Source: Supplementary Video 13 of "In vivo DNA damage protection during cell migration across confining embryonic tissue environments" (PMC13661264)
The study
The authors film neural crest cells in living zebrafish embryos as they move through tissue spaces of different widths, and examine nuclear shape, the nuclear envelope and DNA damage.

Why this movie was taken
It shows mid-trunk neural crest cells still in the premigratory region, for comparison with a movie of migratory cells. Neural crest cells carry nls-emGFP, a nuclear-localised green protein (Sox10::Kalta4;UAS-nls-emGFP line). mApple-53BP1 trunc mRNA was injected into one cell at the 4- to 16-cell stage, so only some cells carry it, and they need not be neural crest. This reporter (white/grey) is the minimal region of 53BP1 that gathers in spots at DNA double-strand breaks. No drug treatment is mentioned. Left panel: overlay, neural crest green, with orange arrowheads pointing to neural crest cells. Right panel: 53BP1 alone, with white arrowheads added by the authors. Maximum projections; anterior left, dorsal up. The methods give 1 min between time points; the clock is hh:mm and ends at 02:59. Scale bar 10 µm. A title card comes first.

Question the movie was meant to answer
How is the 53BP1 signal distributed in the nuclei of premigratory trunk neural crest cells, and does it change over time?

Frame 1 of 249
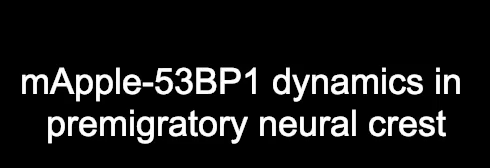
Trunk neural crest cells arise along the dorsal neural tube and, before they migrate, sit there as a premigratory population; in zebrafish they later leave ventrally, many by squeezing between neural tube, notochord and somite. In other migrating cells, tight gaps can deform the nucleus, strain or rupture its envelope and be followed by DNA damage. Premigratory cells have not yet made that journey, so they give the baseline against which migratory cells can be judged.

The damage readout is the truncated 53BP1 reporter. The equivalent region in other cells binds modified histones on chromatin flanking double-strand breaks, so an undamaged nucleus should show mostly diffuse signal, while a break gathers the reporter into a focus that persists until repair. Foci need not mean confinement: replication stress, or damage inherited through mitosis, can also produce them, and proliferating embryonic cells probably carry some. Because the mRNA entered one early blastomere, the reporter will be mosaic and only nuclei that also carry nls-emGFP can be assigned to the crest.

No cells are visible yet, only the title naming mApple-53BP1 and premigratory crest, so the starting state of these nuclei, diffuse or focal, remains open.

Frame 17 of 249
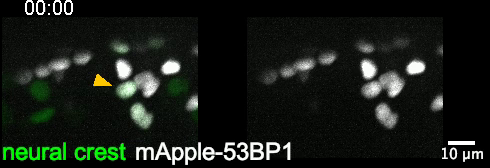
At the start of filming, the premigratory crest holds its 53BP1 reporter mostly dispersed through the nucleus, as expected when few breaks are large or long-lived enough to gather it. The arrowed crest nucleus, positive for both nls-emGFP and mApple-53BP1, is a smooth oval about 8 µm long with no distinct focus. Its compact shape gives no sign of squeezing, although small or dim foci could be lost in a maximum projection.

The reporter is mosaic, as predicted: some crest nuclei have nls-emGFP alone and cannot report damage, while a dorsal row of nuclei has 53BP1 without clear nls-emGFP and probably belongs to another tissue. Two fainter nuclei at the very dorsal edge do carry both markers. The brightest nuclei probably inherited more mRNA; their uniform brightness is saturated, so it neither indicates damage nor rules out foci. A second double-positive profile, ventral to the arrowed cell, looks bilobed, either an indented nucleus or two overlapping ones. A single time point cannot yet show whether the diffuse state lasts.

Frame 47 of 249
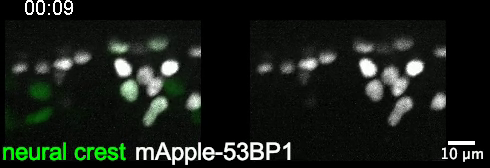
The ventral double-positive crest cell is reshaping its nucleus strongly within nine minutes, yet its 53BP1 reporter stays dispersed. The bilobed profile folds into a deep V by 4 min, then by 9 min straightens into a dumbbell about 14 µm long, reaching dorsally and posteriorly. The continuous signal through these shapes makes one pliable nucleus more likely than the two overlapping nuclei I allowed for earlier, although a projection cannot exclude two. Cytoskeletal pulling or crowding by neighbours probably bends and stretches it; neither is visible here. The nls-emGFP also remains concentrated inside, so there is no sign of gross envelope rupture at these times.

The previously arrowed nucleus turns its long axis and rounds slightly, also without a distinct focus. Premigratory nuclei are therefore not mechanically still, and this deformation has produced no obvious break signal so far. Focus formation can lag damage by minutes, so later frames matter.

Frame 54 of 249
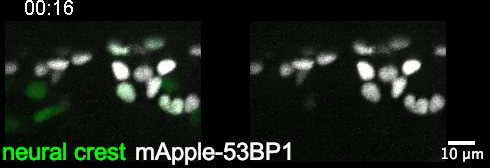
The ventral double-positive crest cell recovers from one extreme nuclear shape and enters another within seven minutes, with its 53BP1 reporter still dispersed. It draws in the thin ventral tail by 11 min to form a compact nucleus, then by 14 min pushes a small lobe posteriorly and ventrally. That lobe enlarges while the original lobe shrinks, so by 16 min a narrow neck joins the two. The single compact stage strengthens the one-nucleus reading, and the lobe exchange suggests nuclear contents moving through the neck. The cell is probably pulling or pushing its nucleus past a local obstacle, though neither the gap nor the cytoskeleton is labelled.

Division is unlikely, because nls-emGFP stays nuclear throughout rather than dispersing as it would at mitotic envelope breakdown; this also argues against gross rupture. The neighbouring double-positive nucleus remains oval and diffuse. Repeated bending has therefore not yet produced a visible focus, although dim foci could be hidden by the grain.

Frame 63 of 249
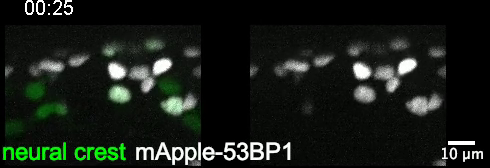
The ventral double-positive crest cell finishes bringing its nucleus through the neck and relaxes it into one compact body. The posterior lobe stays nearly in place while the anterior lobe empties into it, shrinking to a hook by 19 min and a blunt tip by 21 to 22 min. Only a small point remains at 25 min. This strengthens the one-nucleus reading. The nucleus has now travelled about 15 µm posteriorly relative to the bright dorsal nuclei since filming began, so the folding and neck passage accompanied real displacement, as if a local constraint was passed, although the obstacle remains unseen.

Its 53BP1 reporter is still grainy and diffuse. About 20 min have passed since the deep V-fold; in other cells foci usually form within minutes of a break, so the earlier bending probably caused no large, lasting damage. The latest squeeze is too recent to judge as firmly.

The neighbouring double-positive nucleus rounds and turns its long axis anteroposteriorly, without a focus. An anterior crest nucleus with nls-emGFP alone also bends into a two-lobed shape, so such pliability is not unique to one cell, but it cannot report damage.

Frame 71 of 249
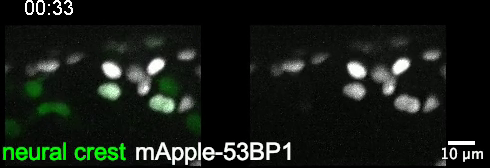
The ventral double-positive crest cell does not keep the compact nucleus it had just regained. It sends the nucleus back out anteriorly: the nucleus bulges ventrally at about 28 min, extends anteriorly with a dorsal notch by 30 min, then smooths by 33 min into a shallow-waisted oblong about 9 µm long. It shifts roughly 4 µm anteriorly, giving back part of the 15 µm it had gained, while the nls-emGFP-only crest nucleus just dorsal to it hardly moves, and a gap opens from its posterior neighbour. Such a reversal fits probing or jostling, perhaps driven by actomyosin, rather than one steady advance past an obstacle.

Its 53BP1 reporter remains grainy and diffuse about 17 min after the narrow neck, so that squeeze too probably left no large, lasting break. The other double-positive nucleus becomes a horizontal oval, also without a focus. An anterior nls-emGFP-only nucleus stays stretched into an arch. A bright patch flickers at 31 and 33 min in a nucleus without clear nls-emGFP; it partly overlaps another nucleus, so a focus cannot be told from overlap yet.

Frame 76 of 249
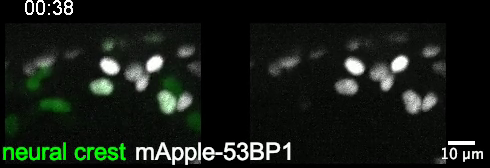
The ventral double-positive crest cell reverses its nucleus again, which supports probing or jostling rather than steady advance. Its waist smooths by 35 min, then the anterior end draws in and the long axis swings from anteroposterior toward dorsoventral by 38 min, leaving a shallow indentation. The nucleus shifts about 2 µm posteriorly and meets its posterior neighbour again. Forces from its own cytoskeleton or from neighbours could turn it this way.

The 53BP1 reporter stays grainy and dispersed throughout, so continued reshaping still brings no visible focus. The other double-positive nucleus moves about 2 µm anteriorly, remaining oval and diffuse; the two crest nuclei began about 11 µm apart and now stand about 25 µm apart, so the cells also change places along the axis. The bright patch in the nucleus without clear nls-emGFP stands out for about three minutes, 33 to 35 min, then merges into the grain, so overlap, a turning nucleus or a very brief cluster is likelier than a lasting break.

Among crest cells without the reporter, the arched nucleus straightens into a spindle, while its anterior neighbour extends dorsally into a body about 11 µm long. Nuclear pliability is therefore shared and reversible here.

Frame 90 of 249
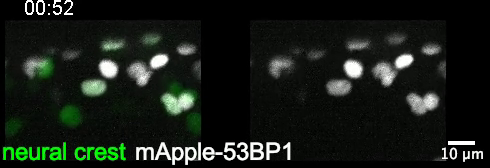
The premigratory crest keeps rearranging its nuclei without gathering 53BP1 into foci. The ventral double-positive nucleus stretches into an oblique oblong by 45 to 47 min, then broadens against its posterior neighbour, its reporter still grainy and diffuse. That neighbour gains nls-emGFP signal from about 45 min, either because it is a crest cell accumulating the protein or, quite possibly, because the nls-emGFP-only nucleus beside it now overlaps it.

Dorsally, a double-positive nucleus becomes small and bright at 40 to 45 min, then flattens anteroposteriorly by 52 min. Both markers brighten together across the whole body, so it probably compacted or turned on end rather than forming a focus.

Anteriorly, the reporter-negative nucleus that had extended dorsally empties its ventral part into the dorsal one and is compact by 42 to 43 min. It ends about 6 µm further dorsal and about 4 µm posterior, so its cell has carried the nucleus through a stretched state. The spindle-shaped nucleus, formerly arched, rounds by 50 min while moving about 5 µm posteriorly and some 4 µm ventrally. Rounding could precede mitosis, but retained nls-emGFP shows no envelope breakdown yet, so simple relaxation is equally plausible.

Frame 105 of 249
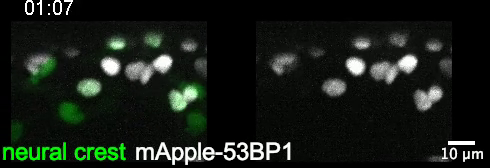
The premigratory crest keeps its 53BP1 reporter dispersed past the first hour, even as its nuclei continue to change shape. The ventral double-positive nucleus kinks at 55 min, smooths by 57 min and presses against its posterior neighbour in a V. At 65 min a clear gap parts the two, confirming separate nuclei rather than lobes of one, and by 67 min they touch again. Such brief contacts fit jostling between neighbours. During the gap, the posterior nucleus looks richer in nls-emGFP dorsally than at its ventral tip, which favours overlap with the nls-emGFP-only nucleus over new accumulation.

Anteriorly, the compacted reporter-negative crest nucleus extends a thin ventral tail by 62 min and becomes an oblique, elongated body by 67 min. Its spindle-shaped neighbour, which had rounded, retains nls-emGFP and becomes oval to bean-shaped, so relaxation now looks likelier than mitotic entry.

The oval double-positive nucleus barely changes and stays diffuse. The flattened dorsal double-positive nucleus brightens as a whole and then shortens, as a turning or compacting nucleus would, without a distinct focus.

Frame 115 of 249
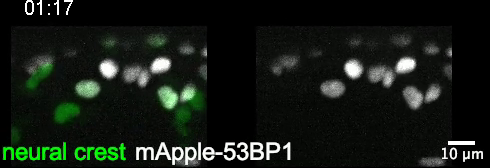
The premigratory crest goes on deforming its nuclei while 53BP1 stays dispersed, now in a cell bordering the ventral double-positive nucleus and its posterior neighbour. Just ventral to that pair, a crest nucleus with nls-emGFP alone draws out dorsoventrally from about 72 min into a column roughly 10 µm long by 74 to 75 min. By 77 min it has gathered into a rounded dorsal part with a thin ventral tail. Its cell is probably pulling the nucleus dorsally through a narrow space between neighbours, but without the reporter it cannot show whether this causes damage. Retained nls-emGFP argues against gross rupture.

The paired nuclei separate again by 77 min; the posterior one narrows into an oblique oval, its ventral end poorer in nls-emGFP, further supporting overlap rather than its own expression. Both remain grainy without a distinct focus, as does the oval double-positive nucleus anteriorly. The anterior reporter-negative nuclei also keep remodelling. The small dorsal double-positive nucleus fluctuates, then loses both signals together by 77 min, probably by leaving the imaged depth rather than by changing its damage response.

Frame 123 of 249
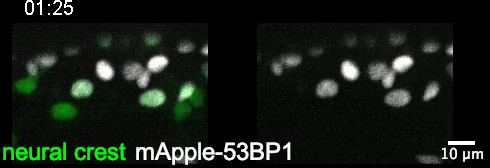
Several premigratory crest nuclei relax into compact shapes together, and 53BP1 stays dispersed as they do. The ventral double-positive nucleus loses its notch by 80 min, then turns its long axis anteroposteriorly to become a smooth oval about 10 µm long by 82 to 85 min. It shifts roughly 4 to 5 µm anteriorly while its posterior neighbour hardly moves, so a clear gap opens between them. Release from that contact, or a renewed anterior pull by its own cytoskeleton, could explain the rounder form. Its reporter is grainy but without a distinct focus. The anterior double-positive nucleus also edges anteriorly, and since the start it has moved about 11 µm that way relative to the bright dorsal nuclei, slowly and with little bending.

The anterior reporter-negative crest nucleus empties its dorsal part into a rounded ventral lobe by 80 to 82 min and is a compact oval at 85 min, several micrometres ventral and anterior of where it began, so it undoes its earlier dorsal move through a similar stretched state. The nucleus that had formed a column draws in its ventral tail, and the anterior bean-shaped one smooths. Each keeps its nls-emGFP, so these recoveries look elastic, without gross envelope rupture, although neither damage nor repair can be read in nuclei lacking the reporter.

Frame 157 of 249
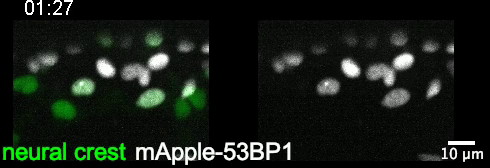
A premigratory crest cell now gathers 53BP1 into a focus, the first distinct one seen here, so the dispersed baseline is not absolute. In the anterior oval double-positive nucleus, the reporter was grainy at 85 min but forms a compact spot about 1 to 2 µm across near the dorsal edge by 87 min, marked by the authors. The rest of the nucleus keeps its diffuse signal, as expected if a small share of the reporter binds chromatin around a double-strand break. The movie is held at 87 min, so the focus's persistence is still unknown.

This nucleus has been among the least deformed, with only a shallow ventral indentation lately, while the strongly reshaped ventral one merely tilts and tapers, without a focus. Visible squeezing therefore seems unnecessary here; replication stress or another endogenous break is a plausible source, although deformation in depth could be missed. Retained nls-emGFP gives no sign of gross rupture.

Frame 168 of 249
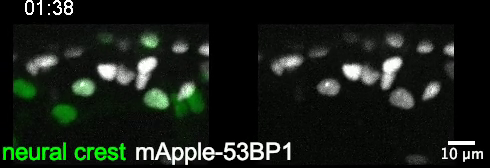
The 53BP1 focus in the anterior double-positive crest nucleus persists, so it is a stable recruitment site rather than noise. It remains one compact spot near the dorsal edge from 87 to 98 min, while the nucleus rounds by 91 min and becomes oval again. Eleven minutes fits a break still being repaired, which in other cells often takes tens of minutes or longer. No second focus appears and nls-emGFP stays nuclear, so the response looks local and without gross envelope rupture; a replication-associated break remains plausible, but its origin cannot be read here.

The ventral double-positive nucleus again reshapes without a distinct focus. It steepens, broadens by about 94 min, then tilts the opposite way while shifting about 2 µm posteriorly, continuing its back-and-forth movement. Deformation and focus formation thus remain uncoupled in these two cells.

Just dorsal to it, an apparently bent 53BP1-positive profile without clear nls-emGFP resolves into two nuclei as they part, so its bend was contact or overlap.

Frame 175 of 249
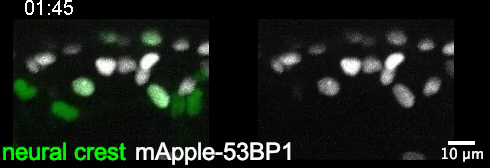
The anterior double-positive crest cell appears to be losing its 53BP1 focus, as expected if the reporter is released from chromatin while a break is repaired. The dorsal spot drops from about 1.8 times the surrounding nuclear signal at 98 min to about 1.6 by 99 to 101 min and, with some flicker, to about 1.5 at 104 to 105 min, still in the same place but now weak. The focus has therefore lasted at least 18 min, and its gradual decline looks more like progressive release than sudden loss. The nucleus also rounds over the same minutes, so turning or slight blurring of a small focus could contribute to the fading; repair itself is not visible. Retained nls-emGFP still argues against gross envelope rupture.

The ventral double-positive nucleus swings its long axis steeply toward dorsoventral, mainly after 101 min, and narrows into a smooth ellipse about 10 µm long without a distinct focus. Two reporter-negative crest nuclei further anteriorly also reshape, one becoming indented and the other elongating. Reshaping thus continues while the only clear focus weakens, which keeps the two processes apparently uncoupled.

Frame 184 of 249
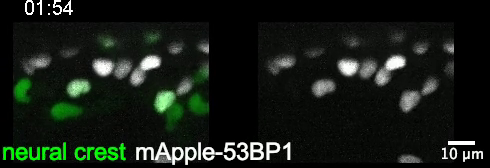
The anterior double-positive crest nucleus clears its 53BP1 focus, which supports a transient response that has resolved. A faint remnant lingers at the dorsal site until about 111 min and is lost in the grain from 112 min, about 25 min after the focus appeared. It goes while the nucleus regains an oval shape and then indents ventrally into a bean, so rounding alone becomes a weaker explanation for its loss. Repair is the likely cause; in cultured human cells many X-ray-induced foci also rise and decline within 75 min (PMC5855741).

The ventral double-positive nucleus holds its steep ellipse until 109 min, broadens to a blunt triangle at 111 min and tilts the opposite way by 113 to 114 min. It shifts about 2 µm posteriorly and meets its neighbour again, without a distinct focus. That neighbour shows little nls-emGFP now that it lies clear of other nuclei, so its earlier signal was probably overlap and it cannot be assigned to the crest.

Among reporter-negative crest cells, the most anterior nucleus curls into a C and a posterior one draws out a ventral tail. Both retain nls-emGFP, so reshaping still proceeds without signs of gross rupture.

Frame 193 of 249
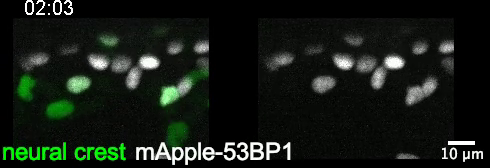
A premigratory crest cell without the reporter now carries its nucleus ventrally, possibly as a first step toward leaving the dorsal region. The nucleus that had put out a ventral tail, just ventral to the double-positive one, stretches into a dorsoventral column by 119 min, shifts ventrally by 121 min and is gathered into a rounded body by 123 min. It ends about 6 to 8 µm further ventral, as if its contents had flowed into the leading ventral part. This displacement is more directed than the earlier back-and-forth movement, but it could still reverse. Damage cannot be read here; retained nls-emGFP gives no sign of gross rupture.

The ventral double-positive nucleus narrows by 117 min, then becomes wedge-shaped and presses against its posterior neighbour, again without a distinct focus. The anterior double-positive nucleus loses its indentation and smooths into an oval. Its focus has not returned by 123 min, about 12 min after its last trace, which strengthens the case for a resolved response, probably repair.

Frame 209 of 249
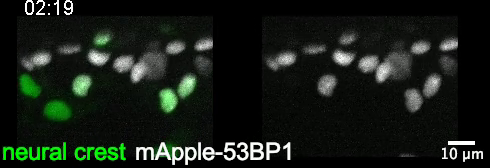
A bright 53BP1-positive cell in the dorsal row, without clear nls-emGFP, appears to enter mitosis. Its nucleus rounds from about 131 min; between 138 and 139 min, the compact signal, about 7 µm across, abruptly becomes a dim, roughly round area about 10 µm wide. Envelope breakdown in a rounded cell would release the reporter in this way. Whole-cell dilution is unlike focus formation, although rupture or death cannot be excluded until daughters appear. This probably non-crest cell also shows what envelope breakdown looks like, which the crest nuclei have not done.

Both double-positive crest nuclei stay without a distinct focus. The ventral one narrows, parts from its posterior neighbour by 134 min and indents; the anterior one turns dorsoventrally and becomes bean-shaped. That neighbour becomes evenly nls-emGFP-positive as the adjacent crest nucleus seems to slide over it, probably overlap again, and shows a soft bright patch at 137 to 139 min that is weaker and broader than the earlier focus. The reporter-negative crest nucleus keeps moving ventrally and by about 131 to 134 min reaches the ventral edge of the visible field, so its directed movement did not reverse.

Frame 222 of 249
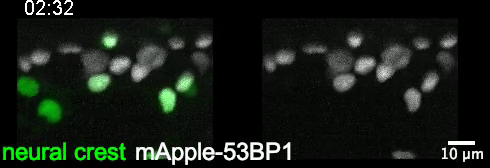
A second bright 53BP1-positive cell, without clear nls-emGFP, appears to enter mitosis just dorsal to the anterior double-positive crest nucleus. Its nucleus unbends, becomes compact and bright by 150 min, then spreads into a dim area about 10 µm wide by 152 min, an abrupt release that fits envelope breakdown. The earlier dispersed cell keeps a sharp outline and shows a darker centre from about 145 to 148 min, probably chromosomes excluding the reporter, as mitotic chromatin excludes 53BP1 in other cells. This favours division over death or rupture, though daughters have not appeared.

The anterior double-positive crest nucleus smooths from a bean to an oblong and travels about 7 µm posteriorly, its fastest shift so far and a partial reversal of its slow anterior drift. It is in place by 148 min, before the cell above it releases its reporter, so that cell's envelope breakdown did not start the movement. It and the ventral one, which broadens dorsally, still show no distinct focus. The nls-emGFP-only nucleus re-emerges beside the posterior neighbour, supporting overlap. The small dorsal double-positive nucleus rounds and brightens in both markers, so it has probably turned or compacted.

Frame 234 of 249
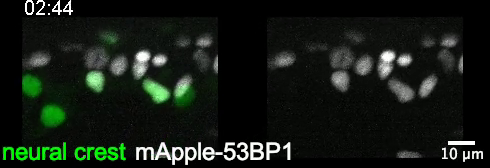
The first dispersed 53BP1-positive cell in the dorsal row completes mitosis, settling the earlier question in favour of division over rupture or death. Its dim territory splits into two lobes by 156 min, as in cytokinesis; by 158 min two small bright bars stand about 7 to 8 µm apart and then swell into ovals. This fits new envelopes re-importing the reporter into compact daughter nuclei, roughly 20 min after its release. Their whole-nucleus brightness is not a damage focus, though saturation could hide foci in the brighter one. The second mitotic cell remains dispersed and looks mottled at 164 min, probably from chromosomes excluding the reporter.

The ventral double-positive crest nucleus pinches at its waist by 158 to 160 min, then swings anteriorly and dorsally into an oblique body about 11 µm long, parting from its neighbour. Its retained nls-emGFP distinguishes this pinch from division. The anterior one rounds, then tapers ventrally. Neither shows a distinct focus, so reshaping still lacks a visible break response.

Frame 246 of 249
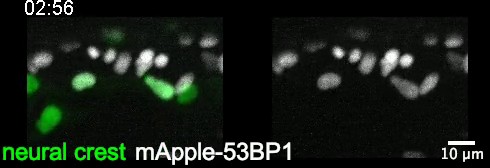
The second mitotic cell in the dorsal row, without clear nls-emGFP, finishes dividing. Its dim, reporter-filled territory is still single at 166 min but forms two lobes by 168 min, aligned anteroposteriorly, as in cytokinesis. By 171 to 172 min the signal has concentrated into two narrow nuclei about 7 to 9 µm apart, which swell into ovals by 176 min. This fits daughter envelopes re-importing 53BP1, again roughly 20 min after its release; the whole-nucleus brightness is not a damage focus.

The anterior double-positive crest nucleus becomes a horizontal oval and travels about 4 to 5 µm anteriorly while its dorsal neighbours barely move, completing the reversal of its earlier posterior shift, so that movement was not a lasting departure. The ventral one kinks at 168 min, then straightens into a rod about 13 to 14 µm long by 170 to 171 min, as long as its early dumbbell, before it shortens, tapers dorsally and touches its posterior neighbour again. Both stay grainy without a distinct focus. Among reporter-bearing crest nuclei, the dispersed state therefore remains the rule, with one clear, transient focus despite nearly three hours of reshaping.

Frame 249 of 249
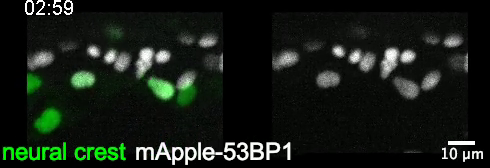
The premigratory crest ends the recording as it mostly began, with its 53BP1 reporter dispersed and its nuclei still pliable. The ventral double-positive nucleus draws its dorsal taper into a broader pear and parts from its posterior neighbour by 178 to 179 min, probably relaxing as local pulling or contact eases. The anterior one stays a horizontal oval with a slight waist. Neither shows a distinct focus, and both keep their nls-emGFP. The newly divided dorsal nuclei also stay compact and uniformly bright.

Over three hours, then, the two reporter-bearing crest nuclei that could be followed throughout produced one clear focus, which arose in the less deformed nucleus, began to weaken about 12 min after it appeared and was gone after about 25 min, probably through repair. Repeated bending of the other left no visible lasting break response. That suggests a low, transient level of damage before migration, but two nuclei cannot set a rate, and dim foci or small envelope ruptures could have gone unseen. Whether narrow migratory spaces raise damage needs the companion movie.

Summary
Premigratory trunk crest cells remodel pliable nuclei while their truncated 53BP1 reporter, which gathers at double-strand breaks, stays mostly dispersed. The ventral double-positive nucleus folded into a V at 4 min, stretched into a dumbbell by 9 min, passed through a narrow neck at about 16 min and was nearly compact by 25 min, about 15 µm further posterior among its neighbours. It then kept bending, turning and shifting back and forth to 02:59, reaching about 14 µm long again at 171 min, without a distinct focus. Its own cytoskeleton or its neighbours probably supply the force. The anterior double-positive nucleus, usually less deformed, had no focus at 85 min and showed a faint spot at 86 min and a clear one at 87 min. The focus was brightest near 92 min, weakened from 99 min and left its last trace at about 111 min, probably through repair. Crest nuclei followed throughout kept nls-emGFP, so gross envelope rupture is unlikely, although small leaks could be missed. One crest nucleus without the reporter moved ventrally from about 114 min and reached the edge of the field by about 134 min. Two dorsal cells without clear nls-emGFP released their reporter at about 139 and 151 to 152 min. Their daughters concentrated it again by 158 and 171 to 172 min.

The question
Partly answered. In premigratory crest nuclei carrying the reporter, 53BP1 is grainy but dispersed for most of the three hours (frames 17 to 123 and 184 to 249). It does change once: the anterior nucleus shows a single dorsal focus at 87 min (frame 157) that is still bright at 98 min (frame 168), weak at 105 min (frame 175) and gone by 112 min, without returning. The strongly deformed ventral nucleus never shows a distinct focus. Only two reporter-bearing crest nuclei could be followed throughout, so no rate can be set, and grain, projection or movement in depth could hide small foci. In the companion movie, the authors mark bright 53BP1 signal in a strongly lobed crest nucleus at 02:51, but one such cell does not settle whether migration raises damage.

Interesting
First, the one clear focus arose in the less deformed nucleus. It may mark replication stress or another endogenous break, so visible bending seems neither necessary nor sufficient for a focus. I am confident of the focus and of its roughly 25 min life, and unsure of its source. A PCNA reporter would show S phase, and γH2AX staining would test for a break.

Second, ventral nuclear reshaping is large and reversible before migration. It could reflect probing by the cell or passive jostling, with a soft lamina. The reshaping is clear but the force is not. Membrane and actin labels, crest-specific myosin inhibition and lamin overexpression would separate these.

Third, the anterior crest nucleus drifted about 11 µm anteriorly over the first 85 min, then shifted about 7 µm posteriorly between about 138 and 148 min and returned by 176 min. The return overlapped with division of the cell just dorsal to it, but the posterior shift was complete before that cell's envelope broke down at 151 to 152 min. Mitotic rounding therefore does not easily explain the outward move, and the crest cell's own motility is at least as likely. Membrane labels and tracking beside many divisions would test this.

